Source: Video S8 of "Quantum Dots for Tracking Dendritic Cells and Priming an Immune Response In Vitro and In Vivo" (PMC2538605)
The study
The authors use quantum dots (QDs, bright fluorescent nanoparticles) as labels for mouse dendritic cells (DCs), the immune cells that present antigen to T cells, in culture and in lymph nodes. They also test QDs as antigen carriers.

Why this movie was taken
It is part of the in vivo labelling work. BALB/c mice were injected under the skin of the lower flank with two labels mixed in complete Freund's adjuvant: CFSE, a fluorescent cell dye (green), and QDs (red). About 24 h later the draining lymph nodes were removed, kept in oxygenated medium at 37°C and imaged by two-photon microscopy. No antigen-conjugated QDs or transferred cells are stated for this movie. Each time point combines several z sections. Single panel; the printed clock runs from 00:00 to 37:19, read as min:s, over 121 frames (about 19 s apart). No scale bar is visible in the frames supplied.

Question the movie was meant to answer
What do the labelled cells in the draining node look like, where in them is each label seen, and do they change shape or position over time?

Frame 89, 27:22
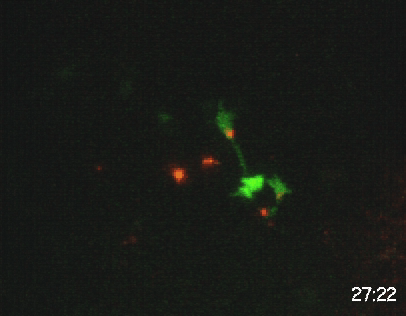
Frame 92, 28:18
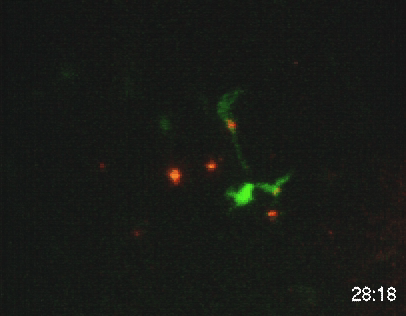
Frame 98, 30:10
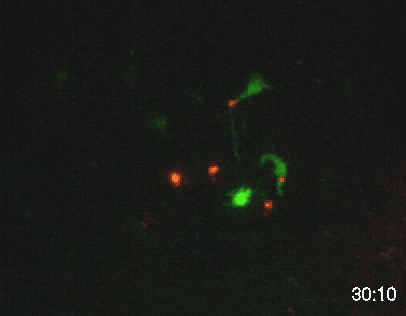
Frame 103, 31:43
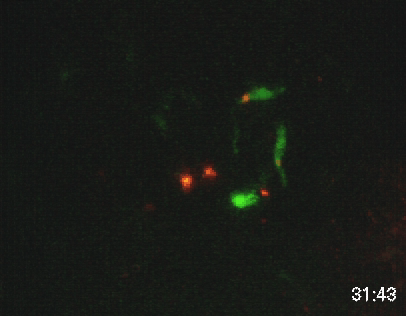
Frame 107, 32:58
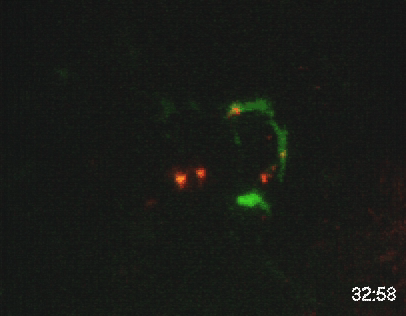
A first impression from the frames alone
A QD spot outside any CFSE outline keeps company with the moving third CFSE cell for about ten minutes. Seen: from about 26:26 the spot lies near the third cell's curled foot. It is left behind when the foot withdraws and passes close to the brightest CFSE cell. It then moves off in the third cell's direction and sits at that cell's tail tip from about 35:09, where it strings out and splits. The two separate and regain proximity several times, which looks more like following or a loose tether than one random encounter. Inference: three readings remain. An unlabelled QD-loaded cell may trail or be attached to the CFSE cell. The cell's own tail may be too thin for CFSE to show while QD vesicles in it still do. Or QD-filled membrane may be dragged at the rear like a migrasome. The notes treat each approach separately and do not test the long co-movement. Shared tracks or chance remain possible.

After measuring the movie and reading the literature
Quantum-dot spot meets three cells in turn
One red quantum-dot spot that seems to tag along behind a green dendritic cell had already been close to two other labelled cells and does not follow the third clearly better than chance, so it is more likely a separate moving cell than a dragged fragment, although whether it has its own faint green body is not settled.

The tests that would settle this, depth and a membrane or lineage label, cannot be run on a projected two-colour movie. One spot in one movie is the whole sample.

The first reader saw a quantum-dot (QD) spot without a green outline keeping company with a moving dendritic cell. The spot and its closeness to that cell are real. Its history changes the meaning. It was near two other cells first: at the end of cell 2's thin tail at frames 64-70, then within half a pixel of the brightest cell at frames 78-82. Even in the reported window, the third cell is the nearest green outline in only 10 of 18 sampled frames; the brightest cell is in 5, and in 3 the two are merged. An object near three cells in turn is unlikely to be the third cell's tail, or membrane shed by it.

Following is not demonstrated. Step directions correlate at r=0.34 to 0.58 in three overlapping windows, and rotated or time-shifted tracks do as well in all three (p=0.14 or more). The stretch is short, so this fails to support following rather than excluding it. The spot does lie nearest where the third cell was about ten frames earlier (10.5 against 27 px). That lag was found afterwards, and its nulls disagree: p=0.12 in one, 0.03 in the other.

Is the spot a cell? It moves about as fast as the QD spots inside two green cells. Its core is no greener than leak from the red channel predicts. After correction a faint green patch is seen 11-13 px ahead of it at frames 100-104. I then compared it with points equally far from bright cells: it passes in 2 of 5 of those frames, in 9 of 36 over frames 86-121, and in 0 of 3 at the end, where I had seen a patch around the second dot. Glow or thin processes of neighbours could explain much of it. A faint body is therefore possible, not shown. Two other QD clusters with no patch also split and string out, so that behaviour needs no special structure.

In the paper, flow cytometry found no QD+ cells without CFSE (Fig 5F), which allows a dim carrier but cannot identify this spot; Fig 5C shows it without remark. Movie S9 has about 97 red spots and 6 green patches per frame, so red spots without an obvious outline are common there. DCs are known to crawl on stromal scaffolds, a possible but untested reason for shared paths.

I favour a separate, poorly dyed QD-loaded cell at about 0.65, with following, depth overlap, a thin tail and shed material as live rivals.

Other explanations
Unlabelled cell attached to or following the third cell (0.13). For: repeated closeness, final tail-tip contact, r=0.47-0.58, lag p=0.03 on one null. Against: correlations within the null, lag p=0.12 on the other null, two earlier companions.
Different depths, projected closeness only (0.10). For: several z sections are combined. Untested.
The third cell's thin tail (0.07). For: green tails reach the spot at frames 94-96 and 114-118. Against: earlier it sat at cell 2's tail; 24.8 and 26.3 px from the third cell's outline at frames 100 and 102, with the line test at background in frames 98-102.
Migrasome, shed membrane or a free QD cluster passed between cells (0.05). For: beaded shape. Against: moves about as fast as the cells' QD spots and reverses; migrasomes form on retraction fibres left behind cells; L1 and L2 also split and string out. Hand-over of a particle between cells is not excluded.

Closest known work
Nearest: PMC2538605 (opened in passages): same movie; motile QD/CFSE-labelled DCs with tails. Left as new: only that this one spot is near three cells in turn.
PMC3556784 (opened in passages): DCs crawl along fibroblastic reticular cell scaffolds, a possible shared route; no pair following or QDs.
PMC2933709 (opened in passages): reticular network as a lymphocyte pathway; ultrastructure, no live pairs.
PMC9786993 (opened in passages): migrasomes on retraction fibres; here the object moves.
Not opened: PMC11473597 (migrasomes), PMC4945005 (FRC network).

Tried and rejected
First spot tracker wandered onto the third cell before frame 74 after an edge error; replaced by a path-optimising tracker with hand-set anchors, so tracks are semi-manual. My first version leaned on the faint green patch; the matched-distance null weakened it (9 of 36 frames), so I narrowed the claim. 'Ahead of the spot' holds in 21 of 26 frames with a patch of 5 levels or more (86-121; 4 behind), but nearby bright cells lie in that direction and could cause it. Mirror control removed frames 97-99. Line test for a bridge to the third cell was mixed: bridge at 94-96 and 114-118, none at 98-102. S9 pair counts are only a rough control.

